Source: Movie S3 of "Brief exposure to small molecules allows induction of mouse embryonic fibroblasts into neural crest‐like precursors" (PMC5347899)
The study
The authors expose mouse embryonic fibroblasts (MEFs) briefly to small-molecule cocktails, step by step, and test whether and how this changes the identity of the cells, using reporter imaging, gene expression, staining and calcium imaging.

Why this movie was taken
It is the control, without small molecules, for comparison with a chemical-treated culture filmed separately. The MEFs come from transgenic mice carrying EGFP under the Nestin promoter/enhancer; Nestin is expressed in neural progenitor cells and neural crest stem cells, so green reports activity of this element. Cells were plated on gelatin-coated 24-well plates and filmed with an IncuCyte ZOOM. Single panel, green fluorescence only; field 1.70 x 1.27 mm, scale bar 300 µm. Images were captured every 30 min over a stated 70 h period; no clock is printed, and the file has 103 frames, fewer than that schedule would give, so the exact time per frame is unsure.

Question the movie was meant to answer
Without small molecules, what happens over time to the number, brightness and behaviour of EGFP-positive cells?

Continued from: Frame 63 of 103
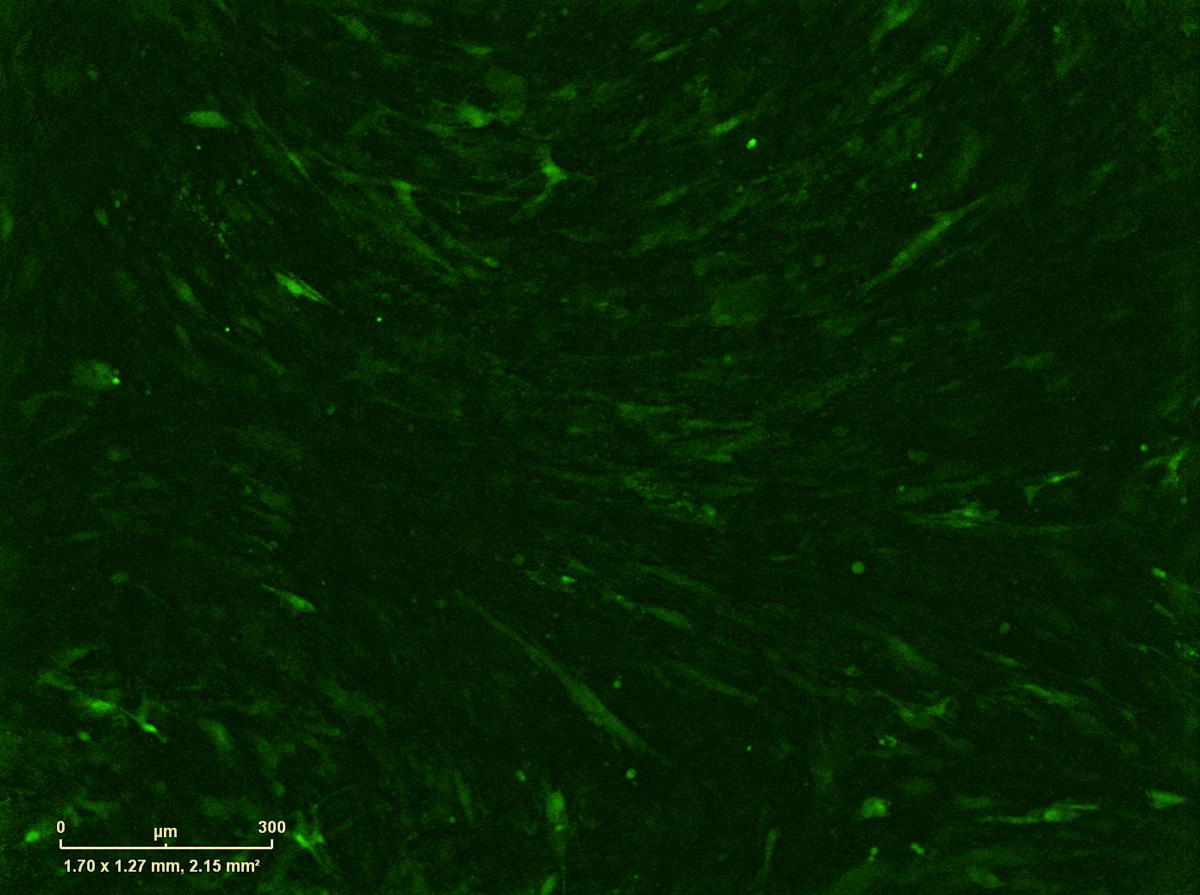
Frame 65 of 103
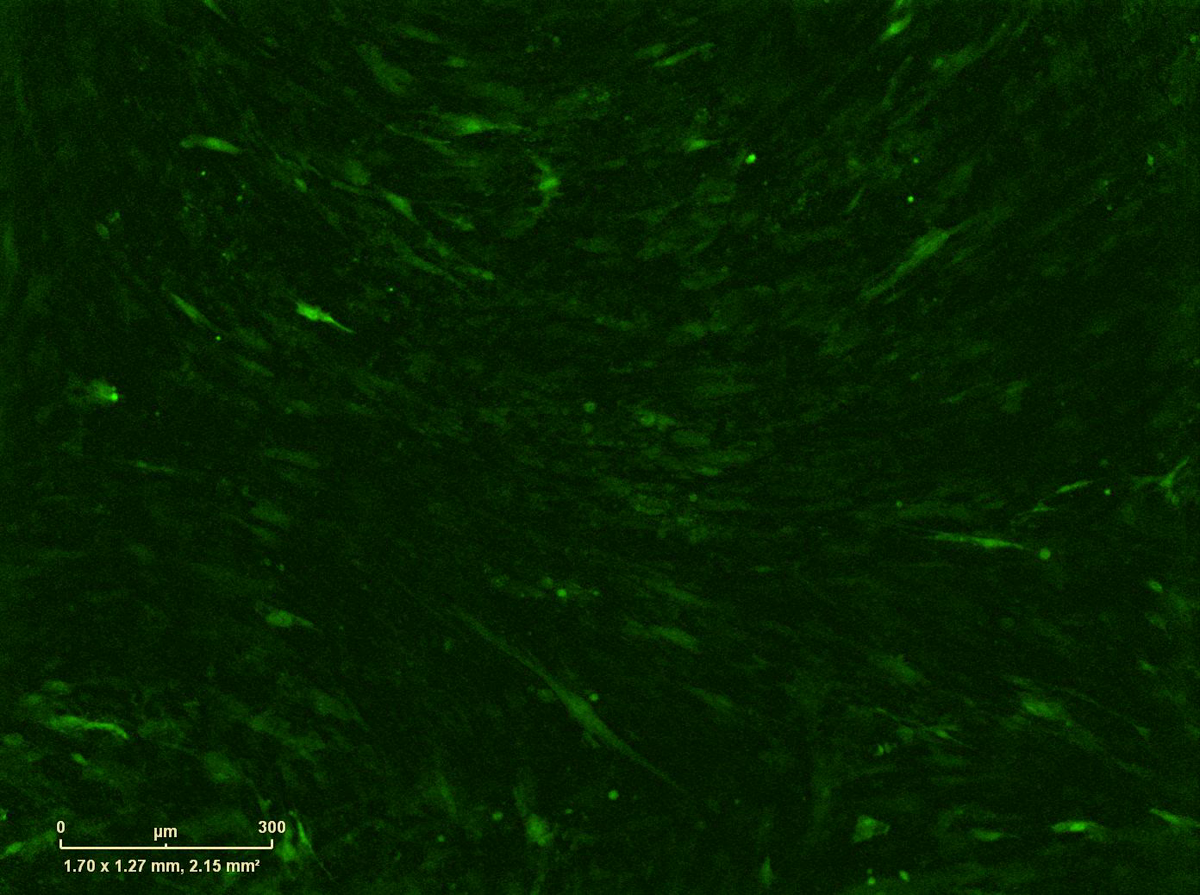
The Nestin-EGFP-positive cells mainly remodel their shape over this short interval of one to one and a half hours, with no clear new recruitment from the sheet. Near the side edge, a ragged cell pulls in its extensions and becomes a slender spindle. The long spindle low in the sheet gathers its EGFP into a thicker middle while its ends thin, and another near the lower edge shortens into a brighter, compact body. Such redistribution fits actomyosin contraction and adhesion turnover and needs no new transcription. The star-shaped cell dims and draws in its processes, again arguing against stable neural-like branching.

The surviving bright spindle advances perhaps 30 µm toward its thin process, probably its leading protrusion, after allowing for a small shift of the whole field. The particle clusters remain scattered without respreading, as expected for dead-cell remnants. I see no convincing division.

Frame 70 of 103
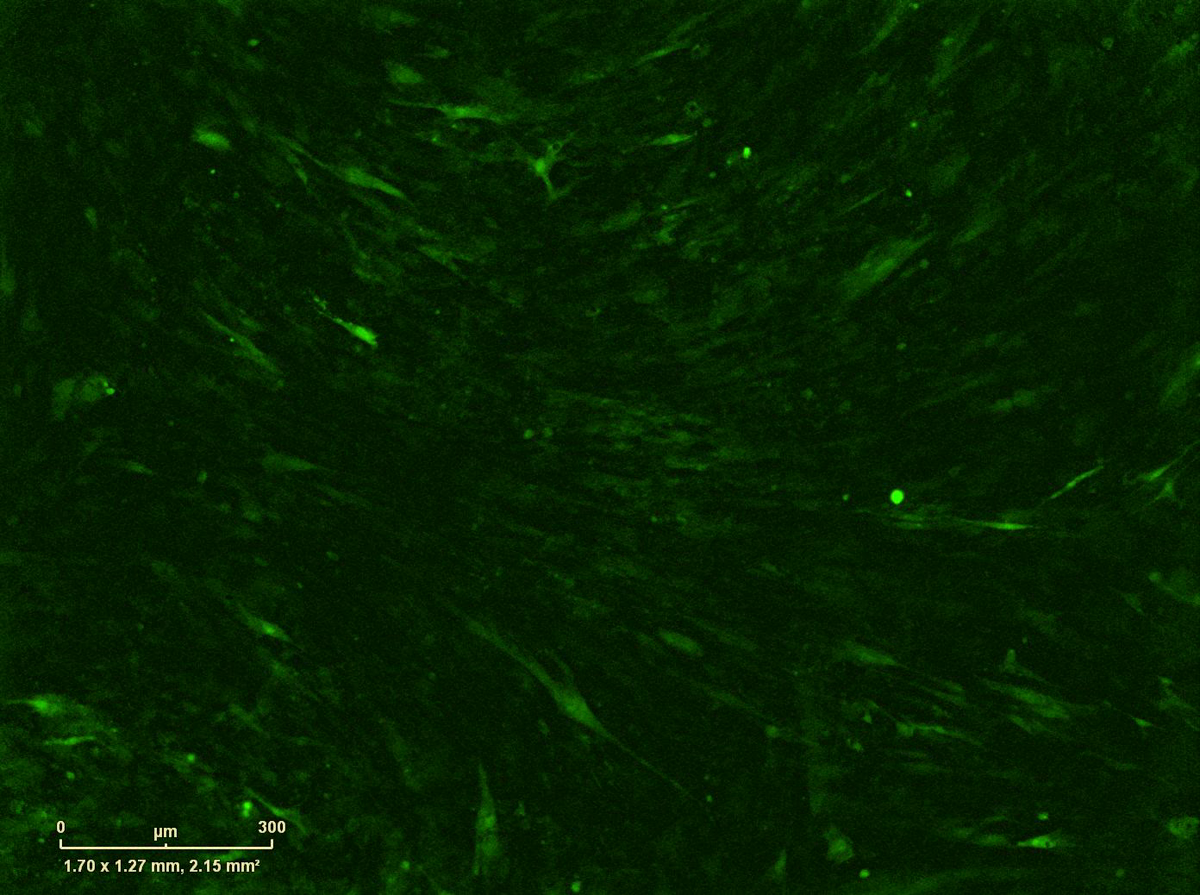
The Nestin-EGFP-positive cells keep cycling through contraction, extension and migration, and the sheet still shows no broad promoter activation. The surviving bright spindle first forks at its front. It then pulls into a compact leading body and crawls about 70 µm in roughly 2.5-3.5 hours, before stalling with a ragged, beaded tail. Retraction remnants torn from old adhesions are the likeliest cause, although its partner beaded before fragmenting, so early death remains possible.

The star-shaped cell narrows to a bipolar form, then re-extends several branching processes without becoming much brighter. Its branching is therefore recurrent but reversible, and cannot by itself indicate neural identity. The compact cell at the lower edge likewise re-stretches into a spindle.

An intensely bright sphere appears within one frame and shifts about 100 µm by the next, too far for ordinary crawling. It is probably a detached, dying cell that drifted in, so it is not evidence of a newly activated cell.

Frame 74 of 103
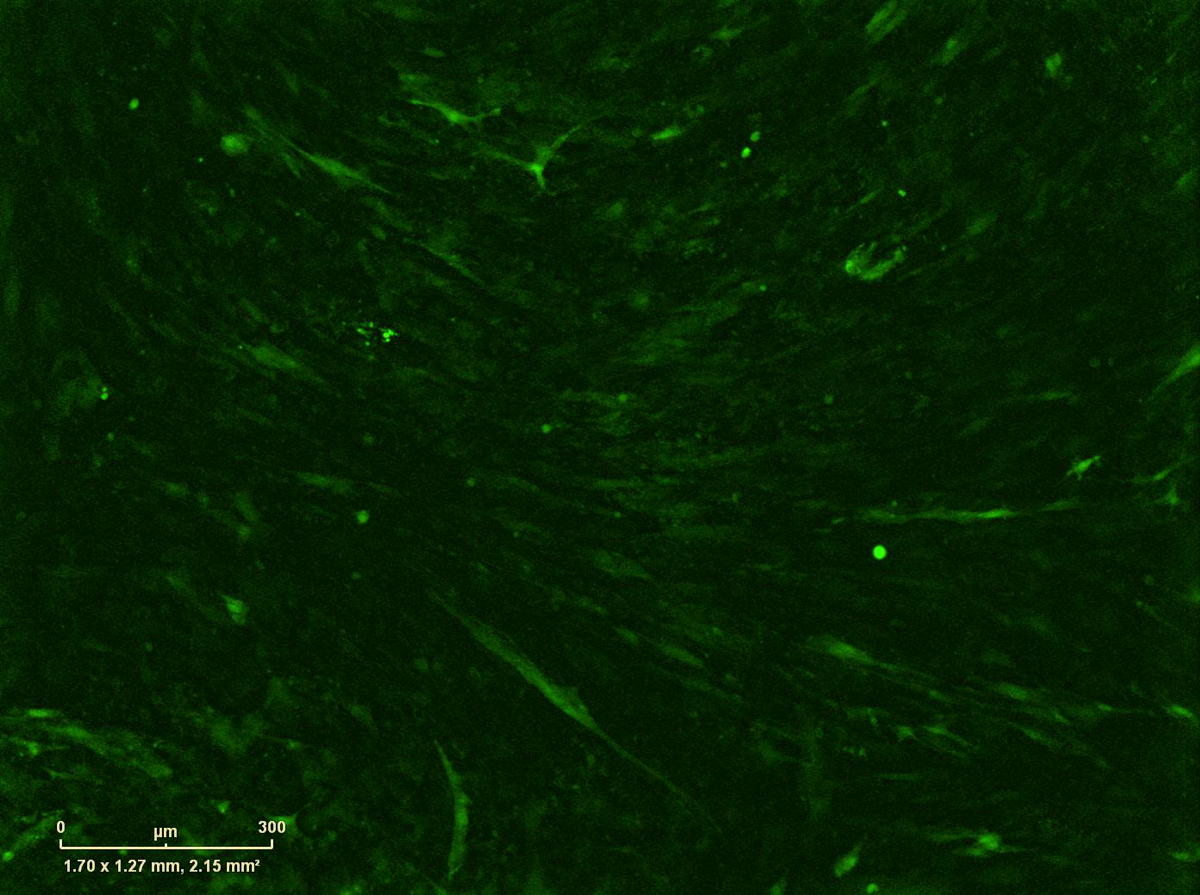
The culture keeps losing bright Nestin-EGFP-positive cells, yet moderately positive cells have become more conspicuous. The surviving bright spindle breaks up within about one frame into particles that remain clustered where it stalled. Its beaded tail was therefore probably early death, rather than the retraction remnants I favoured earlier. Even so, the area covered by distinct EGFP signal is now about 1.5 times that at the start, while the number of distinct patches has risen less. Spread, elongated survivors and incoming cells account for part of this, and a modest rise in promoter activity in weakly positive cells is possible.

In the upper sheet, a broad, dim cell holds its shape for about 1-1.5 hours, then abruptly collapses into a brighter, lobed body and, one frame later, a ragged crescent. Rapid actomyosin contraction with loss of adhesion would concentrate its EGFP. The lobes suggest blebbing before death, but respreading is still possible, and no daughters are resolved.

The detached sphere drifts to a point roughly 80 µm away without spreading or dividing, consistent with a dying cell. The star-shaped cell rearranges into a Y with long arms, and a neighbour also branches, while a slender spindle near the side edge shortens into a compact, ragged form. These changes fit cytoskeletal remodelling and give no evidence of neural conversion.

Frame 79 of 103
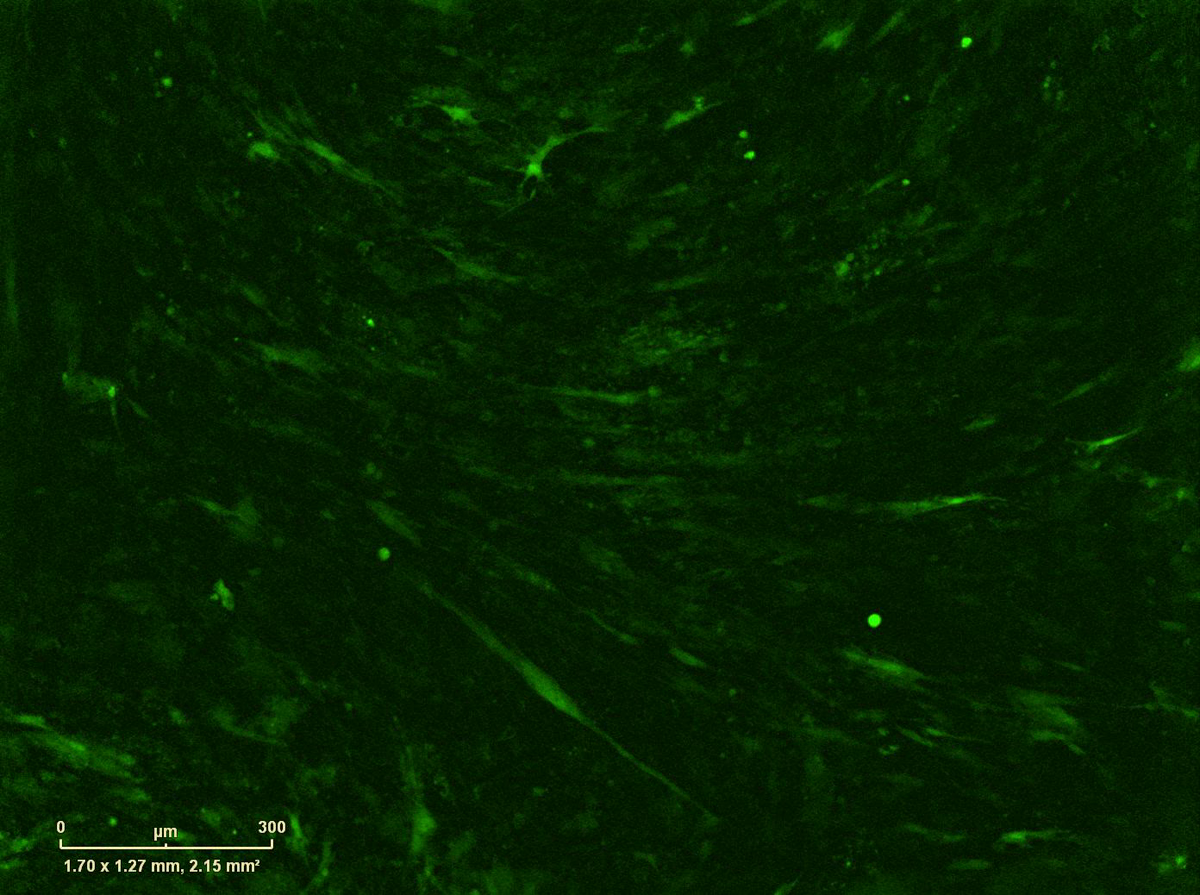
The Nestin-EGFP-positive cells are still being lost to death, while the sheet stays faint. The collapsed crescent in the upper sheet keeps its ragged outline but dims, then granulates into scattered particles within about 2.5-3.5 hours, so it does not respread and blebbing before death is the best reading. A compact cell near the upper corner likewise gives way to a patch of particles. The debris of the former bright spindle thins to one or two specks, perhaps by dispersal or uptake by neighbours, which this channel cannot distinguish.

The detached sphere drifts roughly another 95 µm without spreading, and a second sphere appears abruptly near the top, probably another rounded or floating cell.

Survivors keep remodelling. The ragged cell near the side edge re-extends into a slender spindle, so its contraction was not fatal. The Y-shaped cell keeps its long arm and gains a brighter body, but compaction could explain that. At the opposite side, a broad dim cell abruptly gains bright edges and thin processes, possibly retraction fibres. Its fate remains open.

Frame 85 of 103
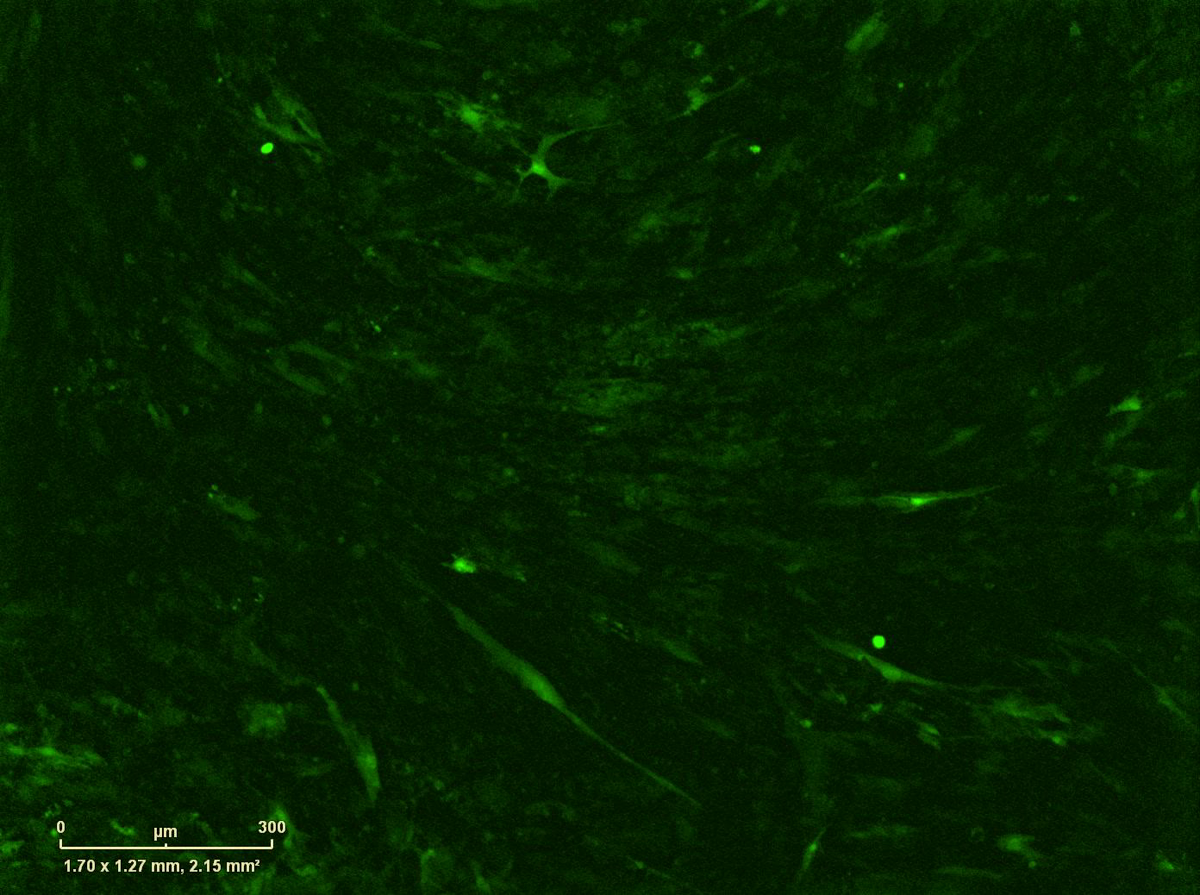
Cell death continues among both dim and bright cells, while surviving Nestin-EGFP-positive cells crawl and remodel. The cell whose fate was open, with bright edges and thin processes, fragments within about an hour, so its processes were probably retraction fibres left by a failing cell. The early fast migrant dies on the same timescale: since losing its strand it has stayed in the lower sheet, dimmer and increasingly compact, and now its ragged body breaks into particles. Fast migration, like high reporter signal, gave no lasting protection.

Between them and the long spindle, a dim cell crawls and elongates over roughly 120 µm, then collapses within one frame into a small, bright, ragged body. Contraction would concentrate its existing EGFP; whether it dies or respreads is still open. Beside the upper spindles, a compact, moderately bright cell rounds within one frame into an intense sphere. Its total EGFP does not increase, so this is contraction rather than new promoter activity, and it shows no daughters over about 2 hours, longer than the one- or two-frame rounding of the cells that did divide. Death or detachment is therefore more likely.

Survivors include a lower spindle that migrates about 120 µm as its outline sharpens. The Y-shaped cell becomes broader-armed and multipolar, again fitting reversible remodelling rather than neural identity.

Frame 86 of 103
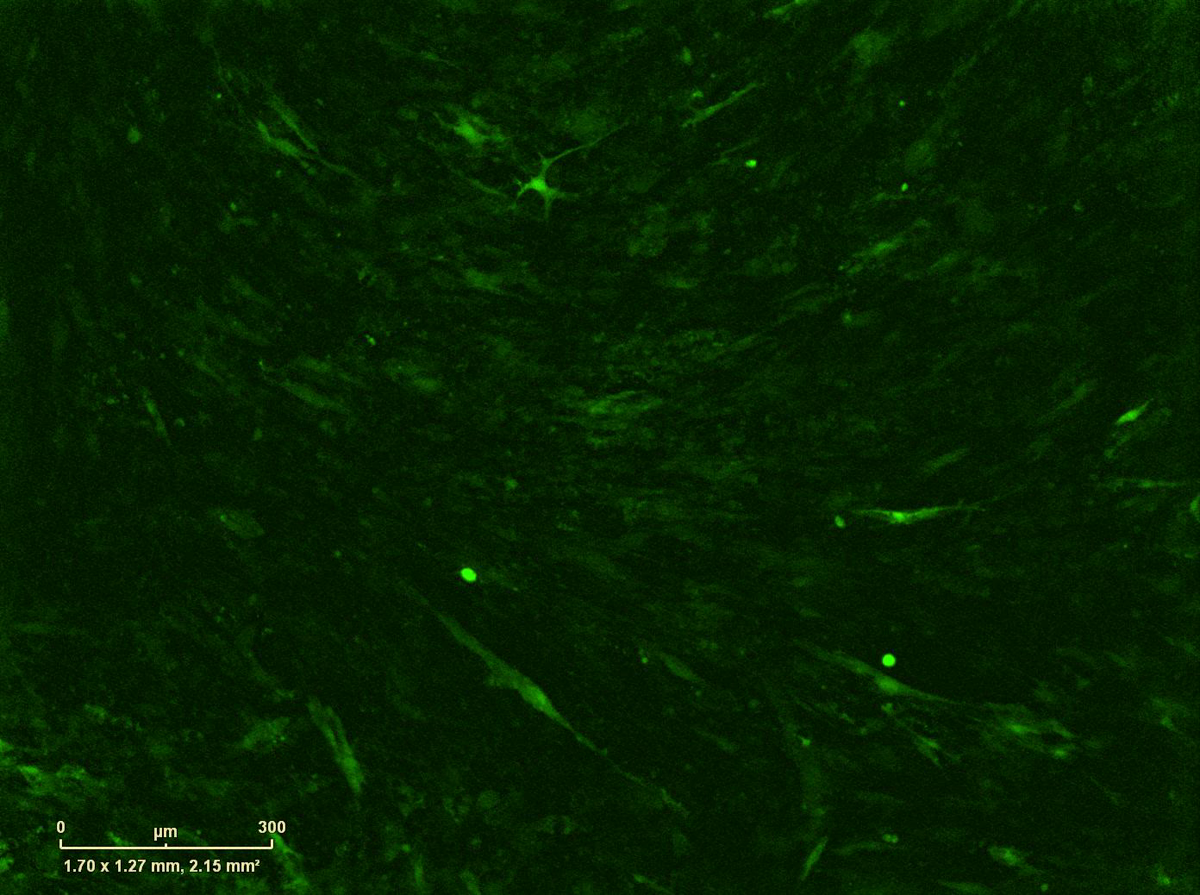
Within this single step of roughly 30-40 minutes, the Nestin-EGFP-positive cells mostly change shape and adhesion, again without recruiting the sheet. The dim cell that had collapsed beside the long spindle goes on to round up, its ragged outline becoming a smooth, bright oval at nearly the same site. Loss of its remaining adhesions with cortical contraction would do this and concentrate existing EGFP. Death remains likely given earlier collapses, but mitotic rounding is now a real alternative that only daughters or fragmentation can settle.

A bright sphere beside the upper spindles vanishes without visible daughters, probably drifting away or losing EGFP on rupture, whereas the sphere near the lower spindle persists unchanged after allowing for a small shift of the field. A weaker oval body appears beside another bright spindle, its origin unresolved.

Among survivors, the multipolar cell thins its thick arm into a slender process, and a compact upper cell stretches into a spindle, consistent with reversible cytoskeletal remodelling.

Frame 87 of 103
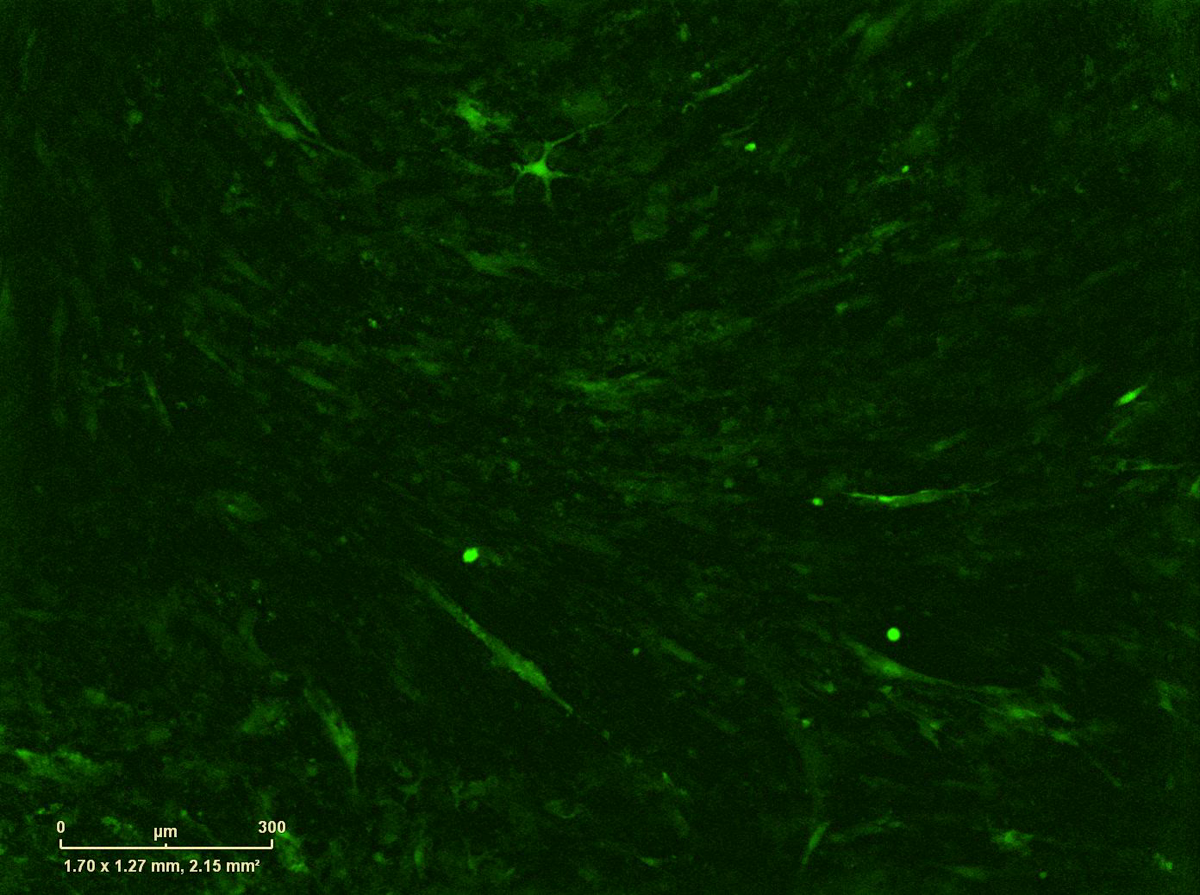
The Nestin-EGFP-positive cells keep adjusting their adhesions over this single step, with no new recruitment from the sheet, so the control's overall behaviour is unchanged. The cell that rounded up beside the long spindle stays bright and compact at its site after allowing for a field shift. Its outline becomes slightly angular and its long axis turns, which fits weak attachment or early blebbing, but neither daughters nor fragments appear, so death versus mitosis remains open.

The small oval body beside the bright spindle becomes more compact and brighter and moves about 30 µm away. It is probably a loose dying cell or fragment rather than a crawling cell. The sphere near the lower spindle shifts only slightly and stays unspread.

The long spindle loses visible continuity with its thin distal process, perhaps through retraction or breakage, though the far end may have belonged to a neighbour. The multipolar cell keeps its long arm and several short processes, consistent with continued cytoskeletal remodelling.

